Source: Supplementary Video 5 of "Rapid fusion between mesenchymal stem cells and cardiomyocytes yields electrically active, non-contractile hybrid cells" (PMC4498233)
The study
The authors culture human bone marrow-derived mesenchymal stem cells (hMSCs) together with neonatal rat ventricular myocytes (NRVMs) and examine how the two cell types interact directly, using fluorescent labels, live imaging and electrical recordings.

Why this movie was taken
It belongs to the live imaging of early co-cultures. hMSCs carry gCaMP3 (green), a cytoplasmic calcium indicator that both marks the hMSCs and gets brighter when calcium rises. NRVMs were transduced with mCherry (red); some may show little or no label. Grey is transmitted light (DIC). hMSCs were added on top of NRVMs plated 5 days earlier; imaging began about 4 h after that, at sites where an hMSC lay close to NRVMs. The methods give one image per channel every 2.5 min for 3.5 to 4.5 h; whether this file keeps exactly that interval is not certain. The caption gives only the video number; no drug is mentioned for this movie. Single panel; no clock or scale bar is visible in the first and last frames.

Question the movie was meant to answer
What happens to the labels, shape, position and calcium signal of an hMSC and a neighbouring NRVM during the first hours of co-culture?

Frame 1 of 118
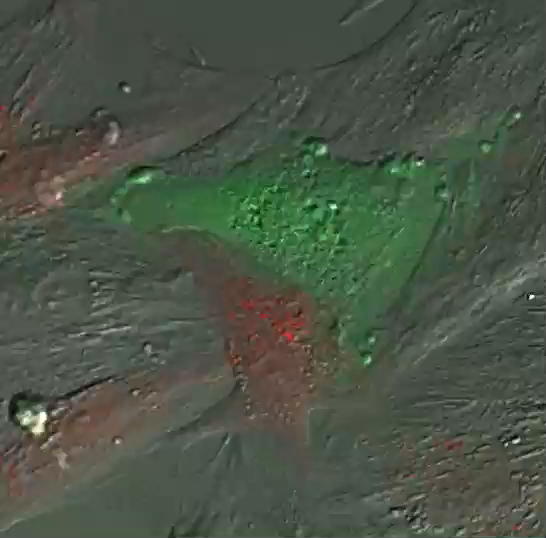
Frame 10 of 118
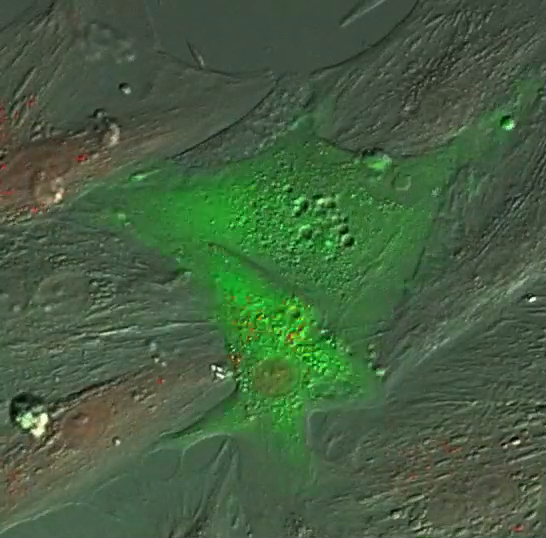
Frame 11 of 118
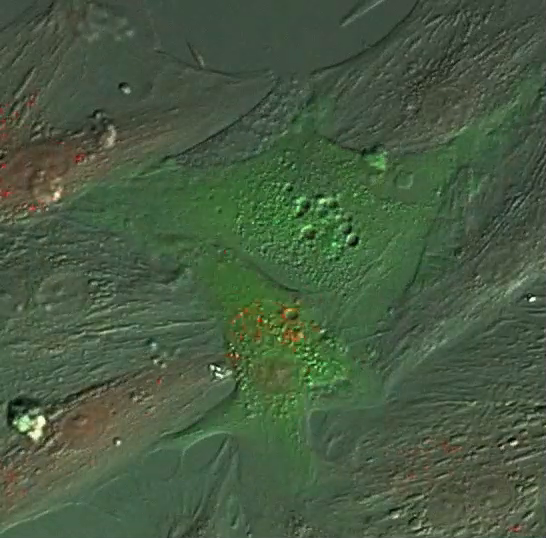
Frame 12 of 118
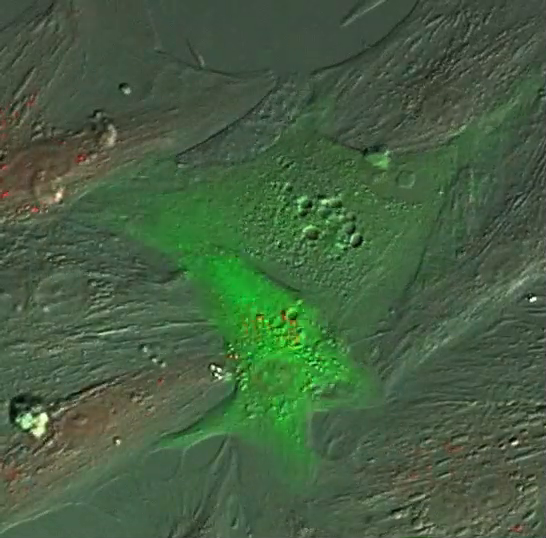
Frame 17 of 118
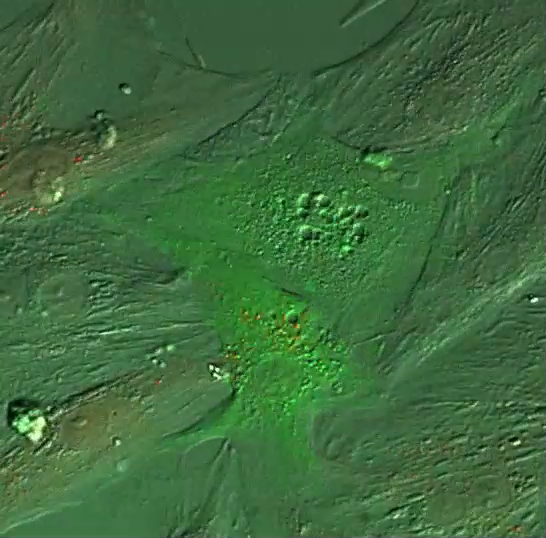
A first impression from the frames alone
Fast two-way mixing of gCaMP3 and diffuse mCherry, too abrupt for gap junctions or gradual vesicle transfer. In the frames, labels are largely apart at frame 7. At frame 10 gCaMP3 fills the neighbour's whole outline, and by frame 11, when calcium is low, gCaMP3 remains there while the neighbour's diffuse mCherry is reduced and a weak mCherry tint covers the hMSC. Nearby mCherry cells keep their label. Established knowledge: proteins of this size do not pass gap junctions. Inference: a wide membrane opening (partial or full fusion) formed within a few intervals, and the ridge outlasting it suggests the opening was local at first.

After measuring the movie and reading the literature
Stem cell and heart cell merge within minutes
A green-labelled human stem cell and a red-labelled neighbouring heart-culture cell share their diffuse labels in both directions within about two to four frames (roughly 5-10 minutes), which is the rapid cell fusion that the source paper reports and for which it supplied this movie.

The observation holds for the one cell pair in this movie, with one weaker part, stated first. The file is a compressed colour overlay in which bright green lowers the red reading. After correction, a drop in the neighbour's mCherry at frame 9 survives, but at stronger corrections part of it rebounds by frame 11, so the size of that loss cannot be trusted. In Supplementary Video 2 the myocyte's red does not fall in absolute terms; it falls only against a brightening control cell. Raw channels, photobleaching, membrane dye and z-stacks were not available.

The rest is firm. The stem cell gains red by 6.0 to 8.5 units between frames 8 and 11 under every correction tried, against a baseline SD of 0.85. Sampled boxes outside the pair changed by -2.3 to +3.8, the stem cell by +8.8 uncorrected. The neighbour's green over background goes from about 3 at frame 8 to 64 in the frame 10 flash, and stays near 30 at frame 11, when the signal is low; so gCaMP3 has entered and this is more than a calcium rise. Two nearby mCherry cells keep their label. Red puncta stay put.

Of four other movies opened, only Video 2 can show onset, and there the stem cell turns red as the myocyte fills with green. That makes 2 of 2 onset movies, both selected by the authors. The other three start later.

Fusion is the best explanation, at 0.94. Gap junctions do not pass proteins of this size (established knowledge). Sliding does not put mCherry across the stem cell. Vesicle uptake should move puncta, and lysate controls show none. The ridge shows no drop at mixing and declines slowly and noisily; a local first opening fits this but is inferred. The neighbour's identity as a myocyte, the pore and the cause are untested in this pair.

Nothing here is new. The supplement captions this file as fusion of a non-motile stem cell. The text reports spread of both labels within 5 minutes, Figure 6B shows both directions in separate channels, and Figure 3 supports fusion by nuclear and Cre-lox labelling. The nearest other papers I opened study contact modes and directed fusion. What is left is a frame-by-frame measurement and an unproven ridge, so interest is low.

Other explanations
1. hMSC sheet sliding over the neighbour without mixing (about 0.03). For: adjacent lamella, small green overlap at the lower right before f9, no z-stack, and neighbour red loss uncertain after correction. Against: green takes the neighbour's outline in one or two frames and mCherry rises across the hMSC far from the contact.
2. Gap junctions (<0.01). For: fused cells express Cx43. Against: established knowledge that proteins this large do not pass.
3. Vesicle, phagocytic or nanotube transfer (about 0.02). For: mCherry puncta exist. Against: puncta stay while diffuse label moves within minutes; lysate controls show no uptake. A wide tunnel that later widens is not distinguishable from fusion here.
4. Calcium brightening alone (<0.01 for the whole pattern). It explains the size of the f10/f12 flashes but not mCherry in the hMSC or green at f11.
5. Display, bleaching or focus artefact (about 0.01 for the whole event). It does explain an uncertain share of the neighbour's red loss, but not the hMSC gain, steady control cells or the Video 2 repeat.

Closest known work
Nearest: PMC4498233 (opened), the source paper; same cells, labels, two-way exchange and minutes scale. What is left as new is only frame-by-frame measurement of Video 5 and the unproven ridge persistence.
PMC3572044 (passages opened): rat MSC-cardiomyocyte contact modes, including partial fusion and nanotubes; membrane dyes and slower time-lapse, no two-way protein exchange in the passages read.
PMC3369562 (passages opened): VSV-G-directed MSC-cardiomyocyte fusion, spontaneous 1.4% against directed 4.7% at 24 h by flow cytometry; endpoint in the passages read.
PMC4959759 (search entry only): models of coupling and fusion.

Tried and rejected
Locating the opening from a spreading front: no clear gradient in the hMSC. Taking neighbour R-B at face value: rejected after coupling correction. Early green rise at f5-f8 as leakage: mostly background. Ridge count as a clean time course: too noisy. Videos 1, 3 and 4 as onset tests: unsuitable. Literature searches found no closer live record.

